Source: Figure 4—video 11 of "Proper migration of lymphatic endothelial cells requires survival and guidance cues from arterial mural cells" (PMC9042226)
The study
The authors film lymphatic endothelial cells (LECs) in the trunk of living, anaesthetised zebrafish embryos as these cells leave the horizontal myoseptum, and test which neighbouring cells and signals influence them, using cell ablation and inhibitors.

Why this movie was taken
It shows an embryo in 10 µM SL327, a MEK inhibitor that blocks ERK activation, added at 51 hours post fertilization (hpf); matching movies show DMSO controls. It is a confocal time-lapse, a zoom-in of a trunk overview (video 12). Genotype Tg(fli1a:nEGFP);Tg(–5.2lyve1b:DsRed2): nEGFP marks endothelial nuclei, DsRed2 marks veins and lymphatics. The related figure shows nEGFP in green and DsRed2 in grey; this file shows magenta and white, and which marker is magenta is not stated. Single panel. The printed clock (h:min:s) runs from 00:00:00 to 17:32:53; the caption says imaging began at 51 hpf, the figure legend says 57 hpf. No scale bar is visible.

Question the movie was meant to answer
How do the position, shape, number and condition of LECs change over time when MEK is inhibited?

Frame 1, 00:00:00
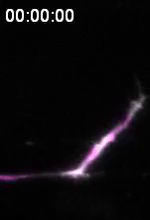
Lymphatic endothelial cells (LECs) in the zebrafish trunk come from the cardinal vein, pause along the horizontal myoseptum as parachordal LECs, then migrate dorsally and ventrally, typically along arterial intersegmental vessels, to build the trunk lymphatics. In other zebrafish work, Vegfc acting through Flt4 activates MEK and ERK to support lymphatic specification and sprouting, while Cxcl12–Cxcr4 helps guide LECs along arteries. SL327 blocks ERK activation by MEK, so this experiment asks whether LECs that have already formed still need that pathway to advance, keep their shape and survive. As the drug bathes the whole embryo, supporting neighbours could be affected too.

At the start, at least one LEC is already leaving the myoseptum: its body climbs obliquely, presumably dorsally, from a broad, bright foot on the myoseptum. A thickened middle probably holds the nucleus, though the overlapping markers leave the number of nuclei uncertain. The irregular leading end carries a fine extension, as expected of a cell exploring its surroundings. A thin strand along the myoseptum joins the foot to a second labelled portion, probably a neighbouring LEC. The cells look elongated and intact, so any MEK inhibition so far has not abolished polarity or protrusions; one frame cannot show whether migration continues.

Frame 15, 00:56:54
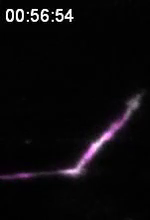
The climbing LEC strand holds its ground for this hour but loses its finest processes, while cell contents behind it keep moving. By 28 minutes the thin extension beyond the leading end has gone, leaving a compact tip with a short spike. The faint process running past the foot along the myoseptum also fades. Allowing for slight drift of the embryo, neither tip nor foot clearly changes position.

The more patchy marker, probably nEGFP in nuclei, shifts along the myoseptal strand toward the foot over both intervals. This suggests that the neighbouring LEC is moving its nucleus, or its whole body, toward the climbing one. Within the climbing strand this signal also spreads toward the tip and the middle slims, as if a nucleus is stretching or two overlapping nuclei are separating.

Reduced ERK signalling may weaken protrusion while leaving cell movement possible, but untreated LECs also extend and withdraw processes, so the pause is not yet evidence of a drug effect.

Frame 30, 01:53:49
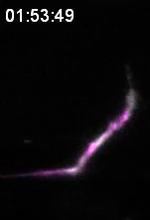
The leading LEC resumes exploring and turns more steeply dorsally. By 01:25 a faint process rises from its tip while the old oblique spike persists. By 01:53 the spike is gone, the tip has narrowed and swung into line with the new process, and that process is clearer. A cell steers this way when one protrusion is stabilized and its competitor withdrawn. In the trunk overview of this embryo, endothelial nuclei without DsRed2, probably of an intersegmental artery, line this path, so the LEC may be following that vessel; in other zebrafish work such arteries guide lymphatics (PMC6737902). Protrusion and steering therefore still work at this stage of SL327 treatment, which weakens the earlier suggestion that the pause reflected failing protrusion.

Behind the tip, the nEGFP signal becomes strong at the bend while another portion stays lower on the strand. This may be two nuclei in LECs travelling in file, but the stretch between them is too bright for nEGFP to be excluded there, and a nucleus of the neighbouring vessel lies against the bend and may add to the upper signal. The cell count therefore stays open. On the myoseptum, the neighbour's signal reaches the foot and the strand behind it thins, so that cell is probably following.

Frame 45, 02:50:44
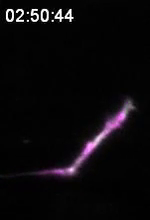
The leading LEC gives up its steeper course and pulls its front back. By 02:22 the upward process has shortened and a second branch has grown out to the side, so the tip is forked. By 02:50 the long process is gone, the front has withdrawn toward the old bend, and only a blunt end with short spikes remains. The turn in the last note was therefore a trial, not a stable commitment to a new path.

Only the front retracts: after allowing for drift, the foot and both probable nuclei hold their places, so the cells are not backing up as a whole. The upper nuclear signal now sits just behind the shortened tip. Protrusions still form but do not persist, perhaps because their adhesions fail or guidance is missing; lowered ERK activity could contribute, but normal probing looks similar. On the myoseptum, the neighbour's signal gathers closer to the foot while its trailing strand fades to a thread, consistent with a follower still drawing up.

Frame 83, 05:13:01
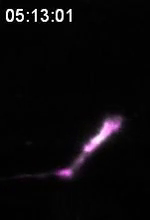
The climbing LECs are now shortening from both ends, so they are compacting rather than pausing; from foot to tip the strand loses nearly a fifth of its length. Cytoplasm empties from the trailing part first: between 03:19 and 03:47 the stretch above the foot becomes beaded, and by 04:16 most DsRed2 has left the foot and the stretch above it, leaving a dim tether. In ordinary migration the rear retracts while the front advances. Here the front probes once more with a thin upward process at 04:16, then withdraws, and by 05:13 it is blunt and broad.

The upper probable nucleus slips back while the lower one edges forward by about as much, so the two crowd together from both sides, unlike the earlier retraction that spared the cell bodies. Failing adhesion under continued actomyosin tension could produce this, and lowered ERK signalling may contribute, directly or through neighbours. The bodies remain bright and unfragmented, so death is not evident.

The neighbour's nEGFP signal condenses beside the foot but does not climb; if it is a follower, it has stalled there.

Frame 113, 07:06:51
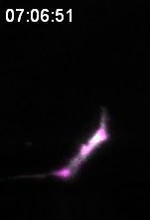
The leading LEC's front keeps collapsing toward the myoseptum even while it sends out a new process, so protrusion and forward movement are uncoupled. The broad front narrows and the upper probable nEGFP signal slides back toward the lower one, which barely moves, leaving one short, compact mass by 07:06. The stretch richest in DsRed2 stays in place, so the front is collapsing onto a nearly stationary cell body. From 06:09 a thin process grows upward from this shrinking front and is distinct by 07:06. In the overview it rises beside the neighbouring vessel's nuclei. In productive migration such a process would anchor and pull the nucleus forward; here it probably has not gained enough grip to resist contraction behind it.

The tether above the foot widens and refills, mainly with DsRed2, so the earlier emptying of the rear was reversible. Cytoplasm may be flowing back from the shortening cell, or the neighbour at the foot may be extending upward, although its nucleus stays put. Lowered ERK activity could weaken forward commitment, but protrusive activity persists and neither body fragments, so these cells still look alive.

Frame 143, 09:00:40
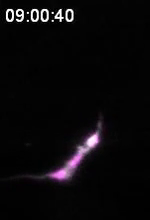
The second LEC now falls back toward the myoseptum, while the leader shortens with its body almost in place. The lower probable nucleus, which barely moved before, slides steadily toward the foot. It goes several times as far as the leader's bright body, so the compact mass reopens: a notch appears by 08:03 and becomes a ragged bridge, mainly of DsRed2, by 09:00. This strengthens the case for two cells, although their boundary is not visible. The leader's body becomes more compact as its front draws in, perhaps because the cell is losing tension or grip along its length.

The leader's upward process persists for most of the interval but thins and shortens by 09:00 without drawing the body up. The neighbour's signal at the foot stretches back along the myoseptum, which weakens the idea that it is a follower about to climb. Lowered ERK activity may reduce commitment to dorsal migration, but movement itself continues. The bodies stay bright and unfragmented, giving no clear sign of death.

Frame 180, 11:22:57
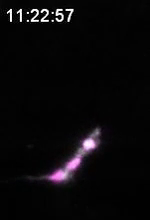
The second LEC's retreat slows sharply, and the LECs now shorten mostly in place. After allowing for slight drift, the leader's body slips back only a little, while the lower nucleus and the neighbour's at the foot nearly hold position, so the fall-back described earlier has largely stalled. The leader's thin upward process shortens step by step until, by 11:22, only a short, ragged stub remains beyond the bright body, mainly of DsRed2.

The leader's bright core, where both markers overlap and the nucleus cannot be outlined, rounds up by 10:54, and the lower nucleus becomes shorter and more sharply bounded by 11:22. Nuclei in elongated migrating cells are often stretched by the cytoskeleton, so this rounding probably reflects lost tension along the strand. Two compact nEGFP signals and the leader's bright core, separated by stretches that are mainly DsRed2, now favour three LECs. Prolonged ERK inhibition could underlie this loss of polarity. Rounding can also precede apoptosis, but nothing has fragmented, so death is not established.

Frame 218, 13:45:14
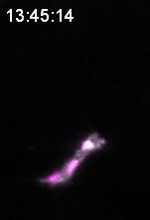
The LECs have stopped retreating, and the leader probes again without moving its body. Its single stub broadens from 11:51, a second short lobe grows out to the side by 12:19, and by 13:45 a ragged, forked front, mainly of DsRed2, spreads beyond the bright body. After allowing for drift, that body stays put. In the overview the side lobe reaches the nearest nucleus of the neighbouring vessel, so the LEC is probably touching its usual substrate. A migrating leader usually favours one protrusion and pulls its nucleus after it; here competing lobes persist for over an hour without either winning. Prolonged ERK inhibition may weaken that commitment, but missing guidance could look the same.

The lower nucleus lengthens along the strand again, so the earlier rounding was not a lasting loss of tension in the whole file. At the foot, DsRed2 falls by about a quarter and the myoseptal thread fades almost away, while the neighbour's nEGFP signal holds. That cell is probably thinning and letting go of its trailing process rather than losing its nucleus. The renewed protrusion argues against the leader dying.

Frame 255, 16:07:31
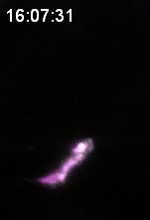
The leader gives up its forked front and settles back toward the myoseptum, so neither competing lobe became a lasting direction of travel. The broad front persists until about 15:10, then shrinks; by 16:07 only a smooth, short cap, mainly of DsRed2, covers the bright body. After allowing for drift, that body slips modestly back. Protrusion without anchorage again ends in retraction, consistent with prolonged ERK inhibition weakening forward commitment, though lost guidance would look similar.

The second LEC changes most. At 15:10 DsRed2 brightens in it while its nEGFP begins to lose its compact peak, and by 15:39 the nEGFP forms a narrow band reaching from the bend almost to the leader's body, filling the former gap. The foot cell's nEGFP also lengthens along the myoseptum and loses its peak, so by 16:07 the two run together. The summed nEGFP signal hardly changes, so it is being redistributed rather than lost. Nuclei may be stretching and overlapping, or nEGFP may be leaking into the cytoplasm as a nuclear envelope breaks down in division or injury; no separate daughters or fragments appear.

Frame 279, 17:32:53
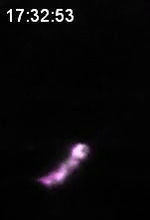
The leader ends the movie rounded up and without visible protrusions, its front much closer to the myoseptum than at the start. Its bright core first stretches into the small cap at 16:35; by 17:04 the whole front is a compact ball on a narrow neck, and a dim notch appears in it by 17:32. Lost adhesion and polarity could explain this, but cells also round before division or apoptosis. No daughters or fragments appear, so its fate remains open.

The second LEC's band withdraws toward the foot, leaving mainly DsRed2 near the neck, but no compact nucleus re-forms there. A stretched, displaced nucleus and an injured one therefore both remain possible. The foot cell narrows and its signal turns patchy, while the sharp bend straightens as the file shortens.

Over 17.5 hours these LECs kept probing but made no lasting advance, and the strand shrank to less than half its starting length. In the matching DMSO movie, a leader that also starts with a forked front passes its bend by 03:37 and nears the dorsal trunk by 04:49, its nucleus moving with it. That contrast fits ERK signalling sustaining directed migration more than protrusion itself, but it compares single embryos and cannot exclude indirect effects through neighbours.

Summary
LECs leave the horizontal myoseptum by extending a process, anchoring it and drawing the body and nucleus after it. In other zebrafish work, Vegfc–Flt4 signalling acts through ERK, and SL327 lowers the number of parachordal LECs (PMC6516831). Here a file of probably three LECs, bathed in SL327, starts elongated and already climbing beside what is probably an intersegmental artery. For about two hours the leader still probes and steers, and a neighbour approaches along the myoseptum. By 02:50 the front has begun pulling back. From 03:19 to 07:06 the strand shortens, its rear empties and refills, and the leader's front collapses onto a nearly stationary body although a new process forms. The second LEC falls back toward the foot by 09:00. After a slowdown to 11:22, a forked front forms around 13:45, then withdraws by 16:07. At 17:32 the leader is a rounded body on a short strand. Protrusion therefore outlasted forward movement, perhaps because adhesion or guidance failed.

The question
The movie answers this partly. Position and shape are clear: the foot stays in place on the myoseptum once drift is allowed for, while the foot-to-tip length falls to about three quarters by 05:13, two thirds by 09:00, half by 13:45 and just over 40% at 17:32. Most of this is loss of the front; the leader's bright body slips back only modestly, mainly late. Number is less certain: two nEGFP signals and the leader's bright core suggest three LECs from about 11:22 to 13:45, with no clear gain or loss, but markers overlap, boundaries are invisible and a vessel nucleus lies against the early bend. Condition is also uncertain: the cells remain labelled and unfragmented, so death is not shown, though late spreading of nEGFP and the final rounding leave injury possible. In the matching DMSO movie the leader nears the dorsal trunk by 04:49. One embryo per condition, without an ERK readout, cannot prove that MEK inhibition caused the retreat or separate direct from indirect effects.

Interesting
1. The leader's front collapses backward while a process extends ahead (06:09–07:06), and the DsRed2-rich body hardly moves. Protrusion may persist without enough adhesion to pull the body. I am fairly sure of the movement, unsure of the cause. Imaging F-actin, a focal-adhesion reporter and an ERK biosensor in LECs, with and without SL327, would test it.

2. The overview of the same embryo shows a LEC in the next segment shortening along the myoseptum to about half its length, toward its intersegmental vessel. Compaction is therefore not peculiar to this climbing file, and ERK may help LECs stay spread. Confidence is moderate, from one embryo. Measuring LEC length in many DMSO and SL327 embryos, and blocking ERK only in LECs, would test this.

3. The second LEC's signal becomes a long band at 15:39 and does not become compact again, while the leader rounds and shows a dim notch. These could reflect nuclear deformation, nEGFP leakage, stress or overlap. Confidence is low. Separate channels, a histone reporter, a caspase sensor, longer filming and drug washout would distinguish them and show whether the rounding is reversible.

